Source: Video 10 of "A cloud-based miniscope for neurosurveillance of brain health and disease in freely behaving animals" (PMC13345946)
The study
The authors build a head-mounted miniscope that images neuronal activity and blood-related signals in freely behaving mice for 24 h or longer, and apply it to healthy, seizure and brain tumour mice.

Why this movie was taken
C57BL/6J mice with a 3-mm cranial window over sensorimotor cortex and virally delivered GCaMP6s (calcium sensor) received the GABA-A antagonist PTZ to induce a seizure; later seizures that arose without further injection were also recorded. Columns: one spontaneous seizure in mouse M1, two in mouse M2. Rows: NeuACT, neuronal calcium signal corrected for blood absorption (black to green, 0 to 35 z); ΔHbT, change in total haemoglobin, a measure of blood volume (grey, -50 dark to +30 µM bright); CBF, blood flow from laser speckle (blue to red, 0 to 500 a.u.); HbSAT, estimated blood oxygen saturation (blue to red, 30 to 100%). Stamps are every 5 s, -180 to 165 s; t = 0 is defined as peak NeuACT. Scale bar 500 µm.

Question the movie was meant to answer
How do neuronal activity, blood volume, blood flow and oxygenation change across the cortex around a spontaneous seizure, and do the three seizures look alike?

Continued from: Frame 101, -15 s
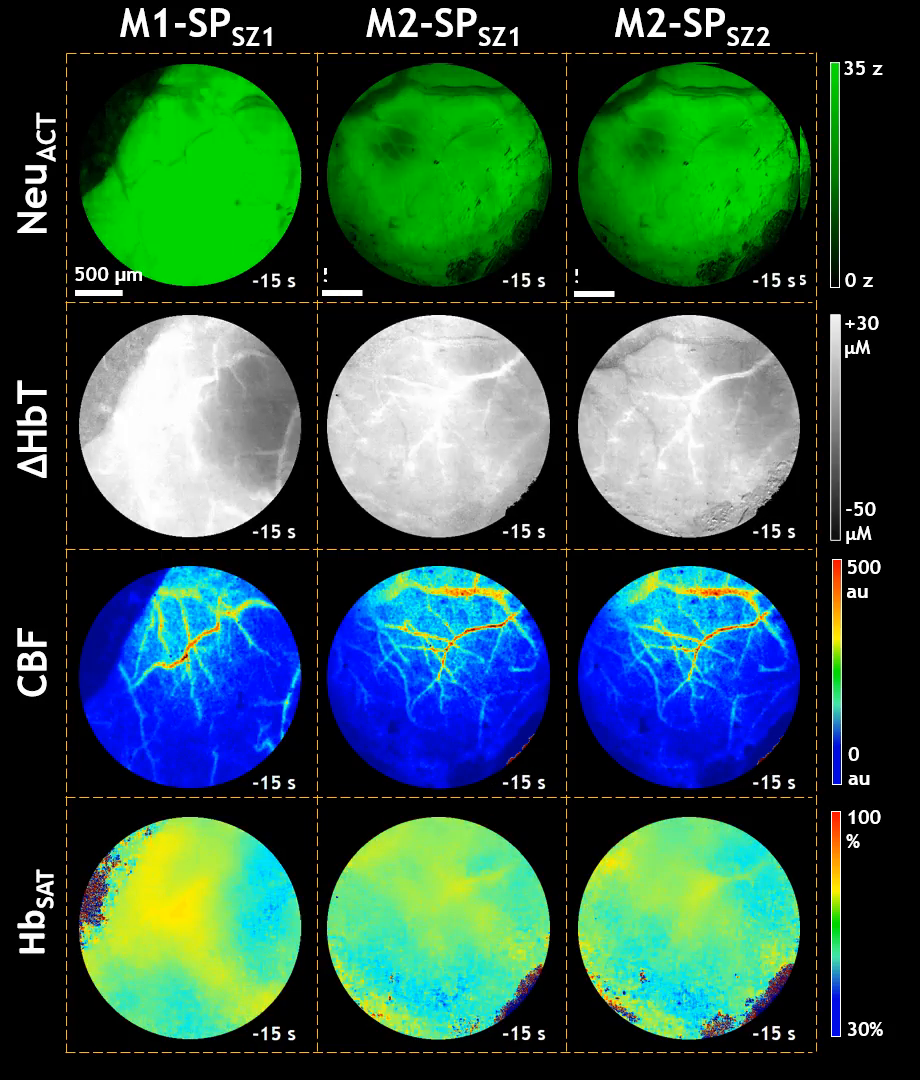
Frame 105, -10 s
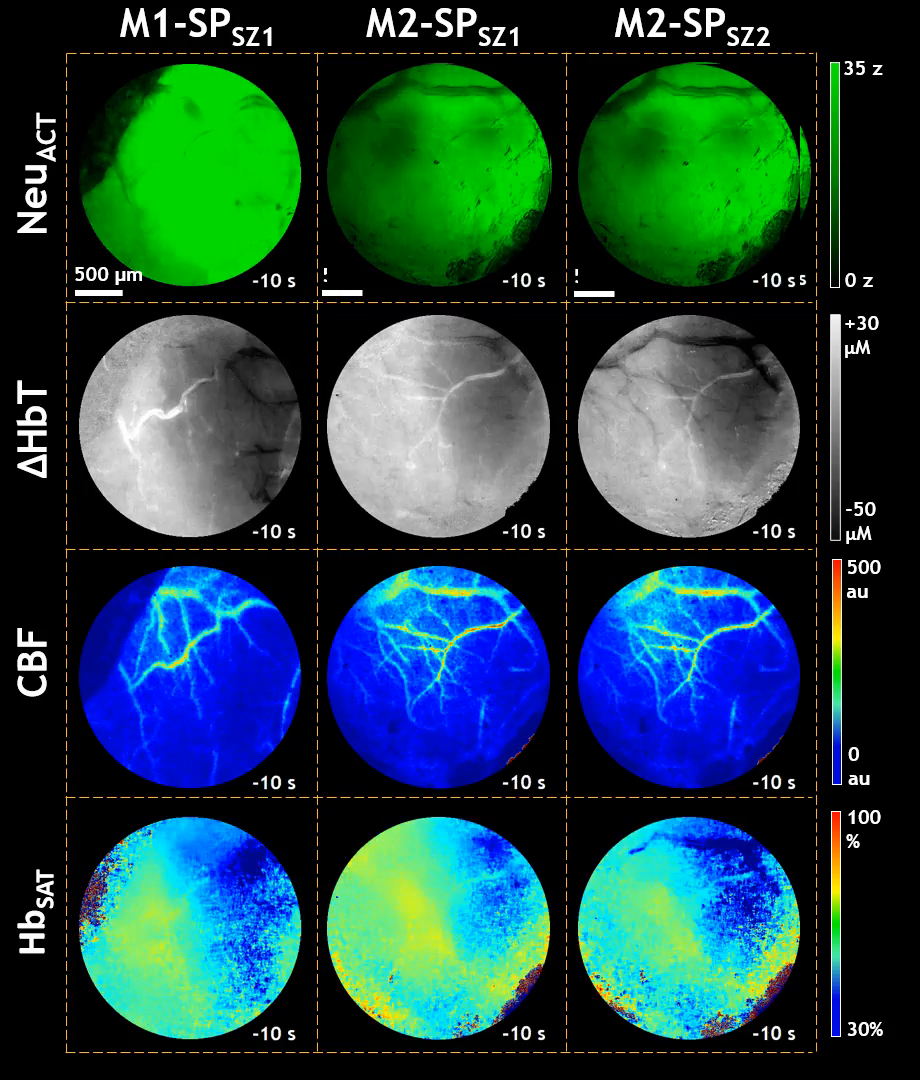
Blood supply is now withdrawing in all three cortices, and the depletion is advancing from the side where it began. In M1 it deepens and reaches past mid-window, moving about 0.6 mm in 5 s. Surface vessels there switch from fuller to emptier than the tissue, so pial vessels now lose blood too, while a branching vessel farther ahead stays engorged. M2's depleted zones grow inward by up to about 1 mm, and the large vessel drains markedly in the second seizure. Flow drops sharply on the side first affected, where saturation falls to about 45-50%, with better-oxygenated tissue ahead; averaged over each window, flow is still at or above its level before the seizure.

Firing demand has not fallen there: NeuACT stays at the display limit over most of M1 and brightens on M2's depleted side, while the side opposite dims in all three. High calcium and low blood thus share roughly one boundary, although incomplete correction for lost blood could exaggerate this. Visible travel, at roughly 7 mm/min in M1 and somewhat faster in M2, strengthens the case for a constriction front linked to spreading depolarization; 5-s sampling leaves that speed uncertain, and vasoconstriction from the seizure itself remains possible.

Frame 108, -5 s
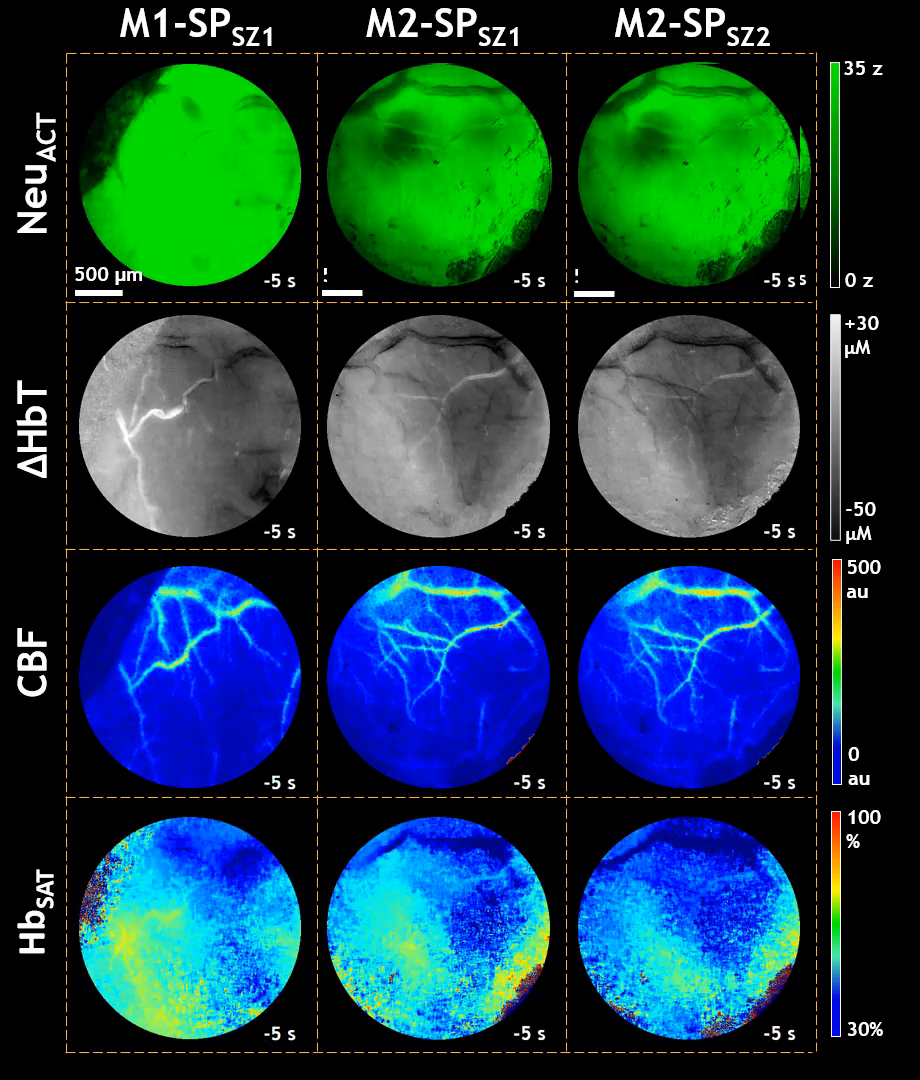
The oxygen deficit now spreads through most of the imaged cortex while firing stays extreme. In M1, depletion crosses mid-window and erases its sharp boundary; the branching vessel stays engorged above draining tissue, so blood is still held in the surface vessel while the bed beneath empties. Saturation falls along upper M1, but the side first affected already regains some blood, with slightly better saturation, as if the worst deficit has moved on.

M2's first seizure catches up with its second: the large vessel drains sharply, depletion extends as a wedge, and blood volume falls even outside it. Finer branches of the central vessel lose blood, flow slackens there, and saturation falls to about 43-54% across the upper cortex, lowest in the second seizure. The large vessel is now poorer in oxygen than the central branch's filled stem, supporting vein versus artery.

NeuACT rises across M2, including the side that had dimmed, as blood leaves that side, but vessel outlines appearing in it suggest imperfect blood correction. The moving trough fits a propagating constriction, though spreading depolarization remains unproven.

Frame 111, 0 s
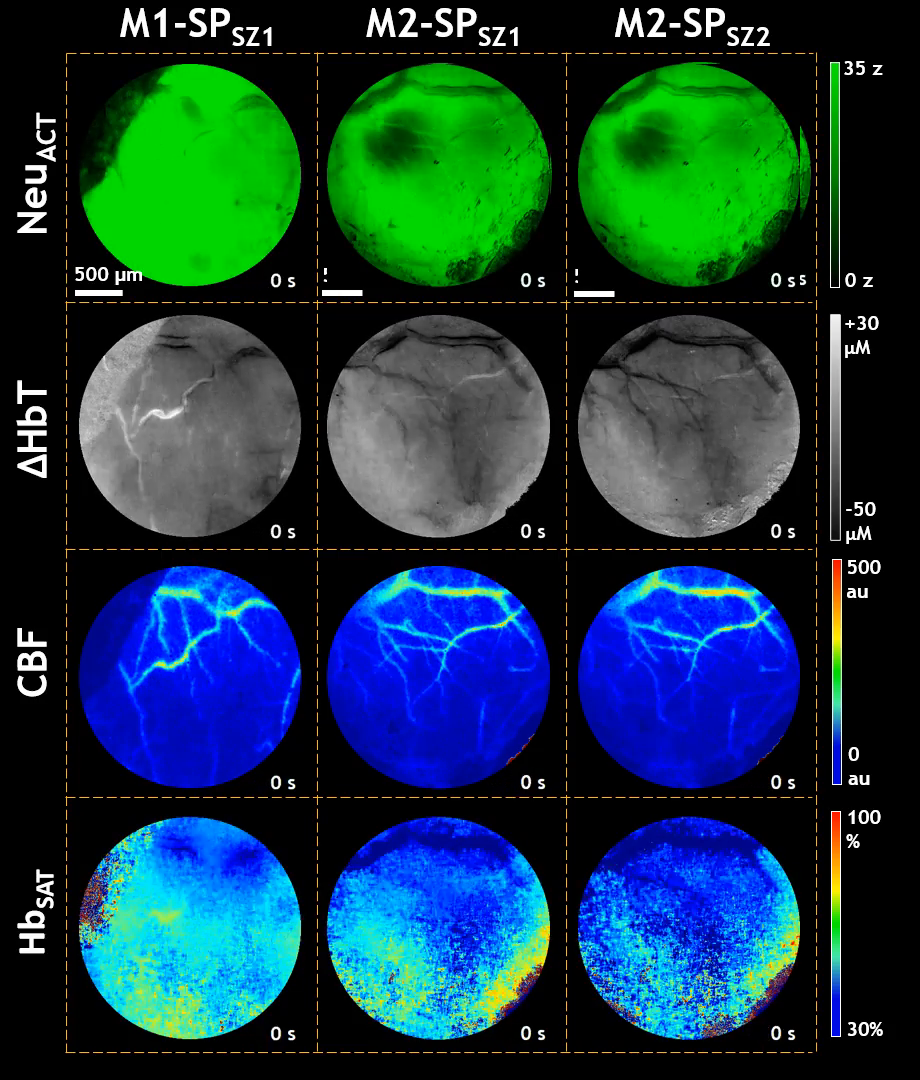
At the defined neuronal peak, supply fails on the side of each cortex that had held out, so the shortage is becoming shared across the field. In M1, tissue around the branching vessel loses its extra blood and the vessel's lower limb drains. Saturation there falls to about 55%, while the side hit first edges up to about 50%, supporting a trough that passes and partly releases.

In M2, blood leaves the tissue outside the depleted wedge and the central vessel's branches, whose finer flow fades, suggesting arteriolar constriction. Saturation is about 42-48% across the upper and central cortex, worst in the second seizure. The depletion has now crossed each window in about 15 s, averaging roughly 8 mm/min in M1 and 11 in M2, around the upper end for spreading depolarization. Flow averages only about 10-20% below its level before the seizure, so vessels still carry blood, but the large supply increase that accompanied seizure onset is gone.

NeuACT strengthens in lower M2 and stays at the display limit over most of M1, easing slightly on the side depleted first. M2's weak patch stays low in both seizures while its surroundings brighten, so local firing, indicator range or blood correction may differ there.

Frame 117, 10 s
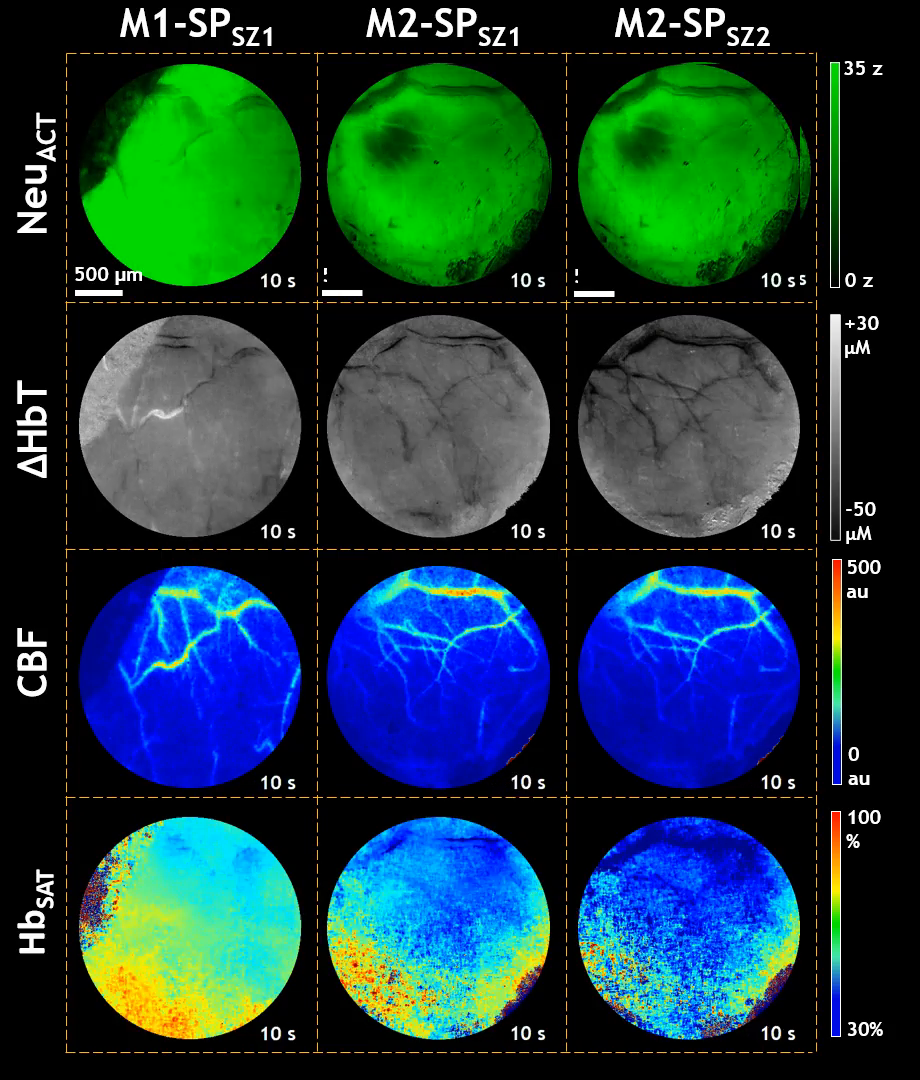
All three cortices reach a widely constricted, blood-poor state, with blood volume about 15-22 µM below reference. By 5 s M2's central vessel drains: in the first seizure its last filled branch becomes emptier than the surrounding tissue, and the wedge blends into the now broadly depleted cortex. M1 holds extra blood mainly in one short vessel segment. Flow recovers slightly in M1 and M2's first seizure but stays about a fifth below its earlier level after the second.

Oxygen begins to improve before blood volume in M1: saturation rises to about 60% in upper M1 and 65-80% in lower M1. Upper and central M2 barely change, near 45-50% in the first seizure and 40-45% in the second; much higher values appear only along M2's noisy lower margin. M1's modest flow gain and falling oxygen use could both contribute. NeuACT does begin to dim in all three, first on the side depleted earliest, suggesting that the seizure is weakening there. However, M1's highest saturation lies where NeuACT remains at its limit and blood is depleted, so calcium may be outlasting firing, or altered blood content may bias the estimate.

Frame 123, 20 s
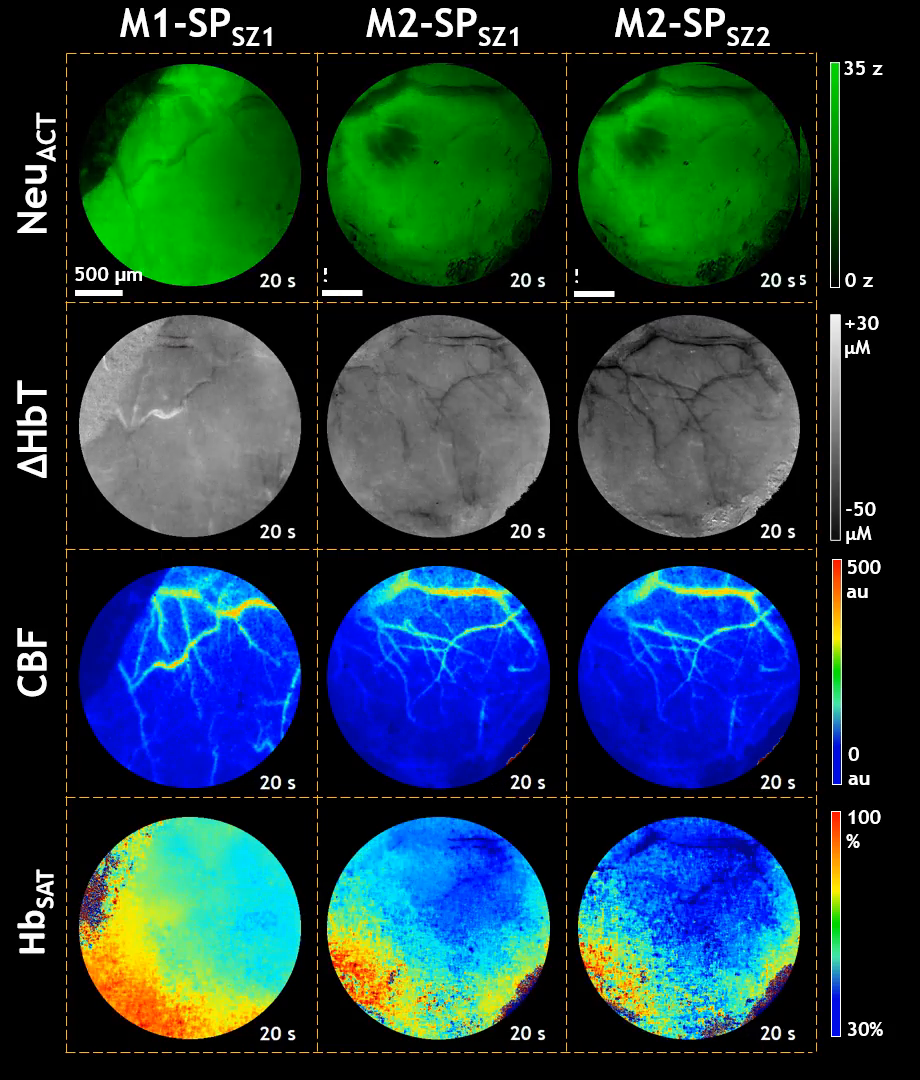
All three cortices are now leaving the seizure, with neuronal calcium falling before blood volume recovers. NeuACT fades from the side depleted first toward the opposite side, most steeply in M1 but in the same order in both M2 recordings, repeating the earlier order of blood loss. GCaMP6s normally decays within seconds, so this slower fall probably reflects waning firing or delayed calcium clearance, perhaps after sustained depolarization.

M1's tissue regains some blood and its vessels blend back into it, apart from the short filled segment. M2's large vessel partly refills in the first seizure but stays drained in the second. Flow improves earlier than volume: M1's rises to about a quarter above its level before the seizure, while M2 only returns to about that level.

Oxygen divides regionally: M1's lower cortex reaches about 75-85%, where NeuACT persists, while the dimmed side stays near 55%; M2's upper and central cortex remains about 42-50%. This weakens my earlier explanation that falling oxygen use alone drives recovery. Uneven perfusion may contribute, and low blood content or residual fluorescence crosstalk could bias the saturation estimate.

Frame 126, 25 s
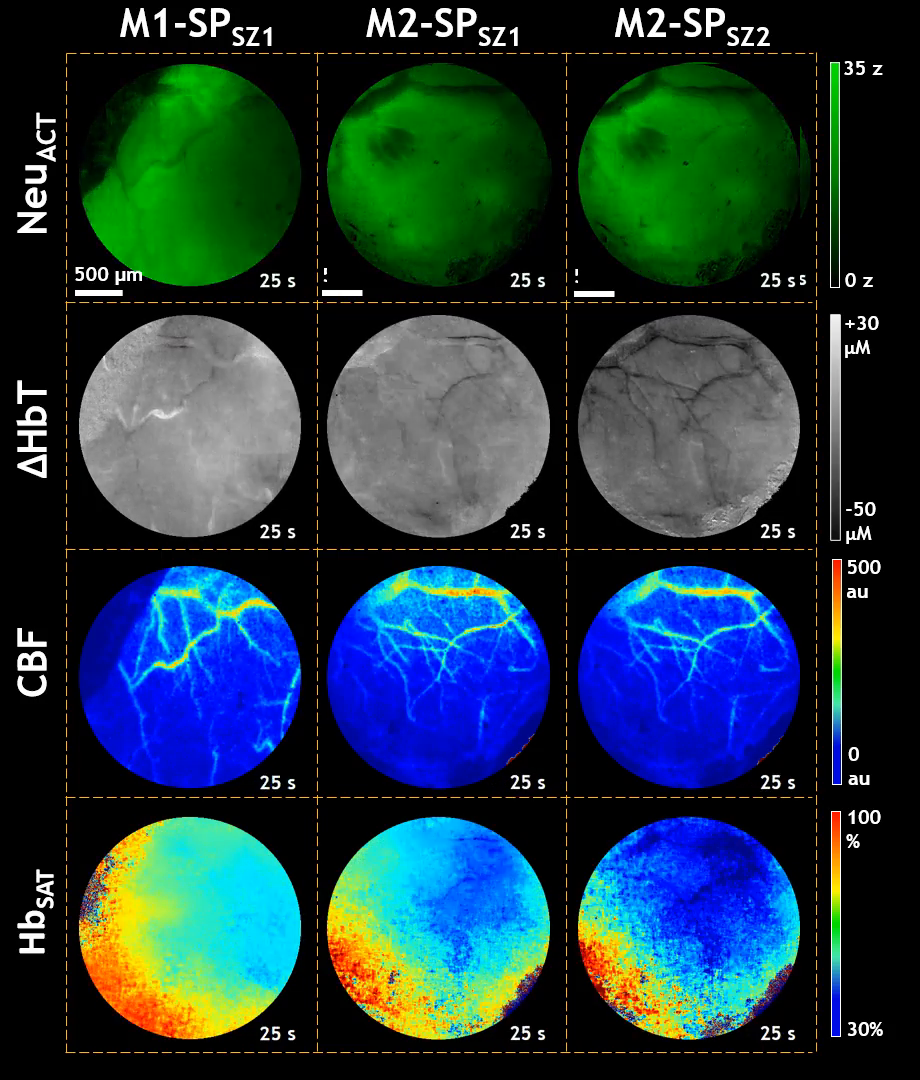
The cortex is now recovering its blood in roughly the order it lost it, while the seizure keeps fading. In M1, NeuACT falls further, lowest on the side depleted first. That side gains blood faster than the opposite side, and a surface vessel there begins to fill. This fits a constriction that is released behind a passing front, though vessels relaxing as the seizure ends would look similar. Saturation there stays near 54% with little flow gain, so the blood returning is not yet well oxygenated; slow transit, continuing oxygen use for ion pumping, or venous filling could explain this.

M2's two seizures recover at different rates even though NeuACT dims similarly in both. After the first, blood volume has regained about half its loss, flow is about a quarter above its earlier level, quickest in the large vessel and nearby tissue, and oxygen starts to recover. After the second, blood volume has barely begun to return, flow is only back to its earlier level and upper-central saturation stays near 40%. Vascular recovery therefore depends on more than how far calcium has fallen, perhaps on the vessels' starting state or a more persistent constriction.

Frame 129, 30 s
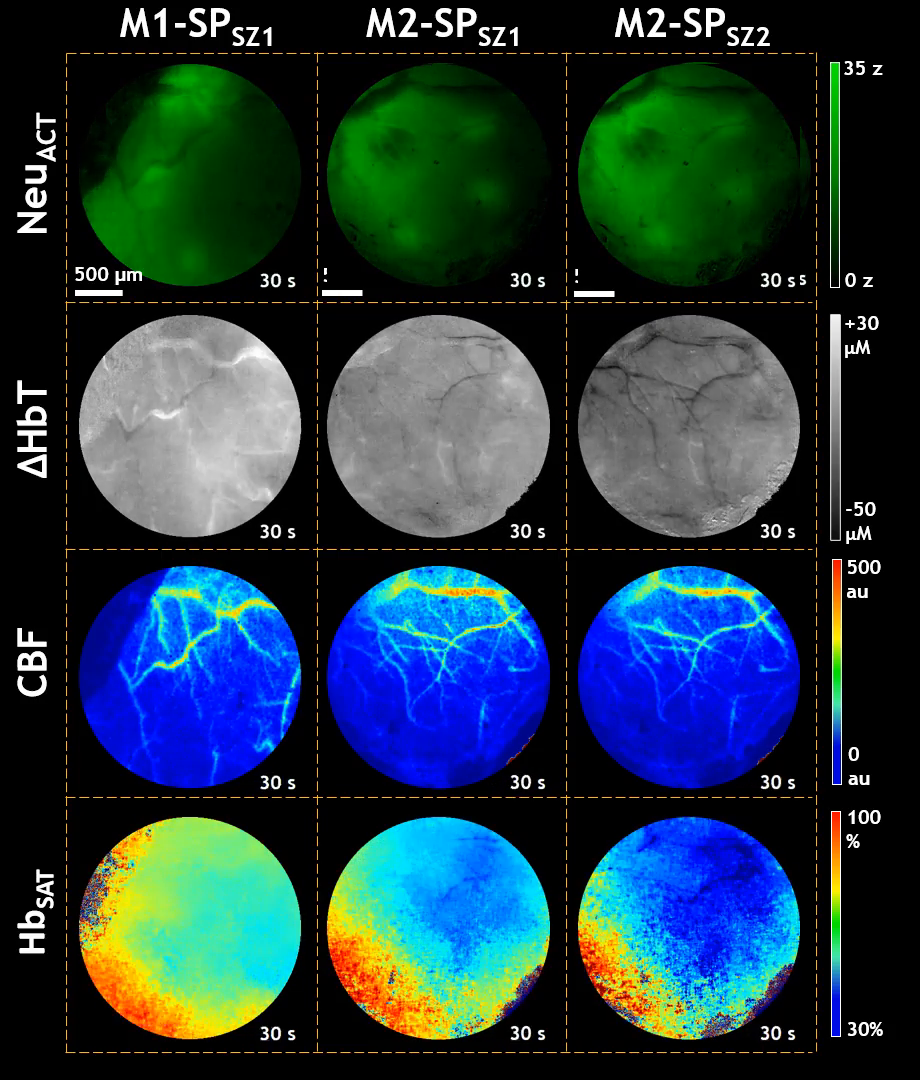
M1's cortex now moves from easing constriction to active refilling, with better oxygenation accompanying the returning blood. The upper surface vessels fill well beyond reference, tissue in the lower-central cortex and on the side depleted first gains blood, and saturation reaches about 60-65% there and in the upper cortex. Because NeuACT drops at the same time, lower oxygen use and post-seizure dilation probably both contribute. Flow, already about a quarter above its level before the seizure, scarcely rises, so this step is mainly a blood-volume gain rather than a surge in delivery.

M2's neurons quieten steeply too, lowest on the side depleted first. In each seizure calcium falls about half a minute after blood left the same tissue, a delay that a wave of prolonged depolarization could produce. Small patches in both mice stay brighter, perhaps lingering activity or stronger GCaMP6s expression. Both M2 recordings also keep refilling, by about 4-5 µM in this step: after the first seizure tissue nears reference and flow is about 40% above its earlier level, while after the second the vessels remain clearly drained, flow is only at its earlier level and upper saturation stays near 43%. Similar neuronal recovery again fails to predict vascular recovery.

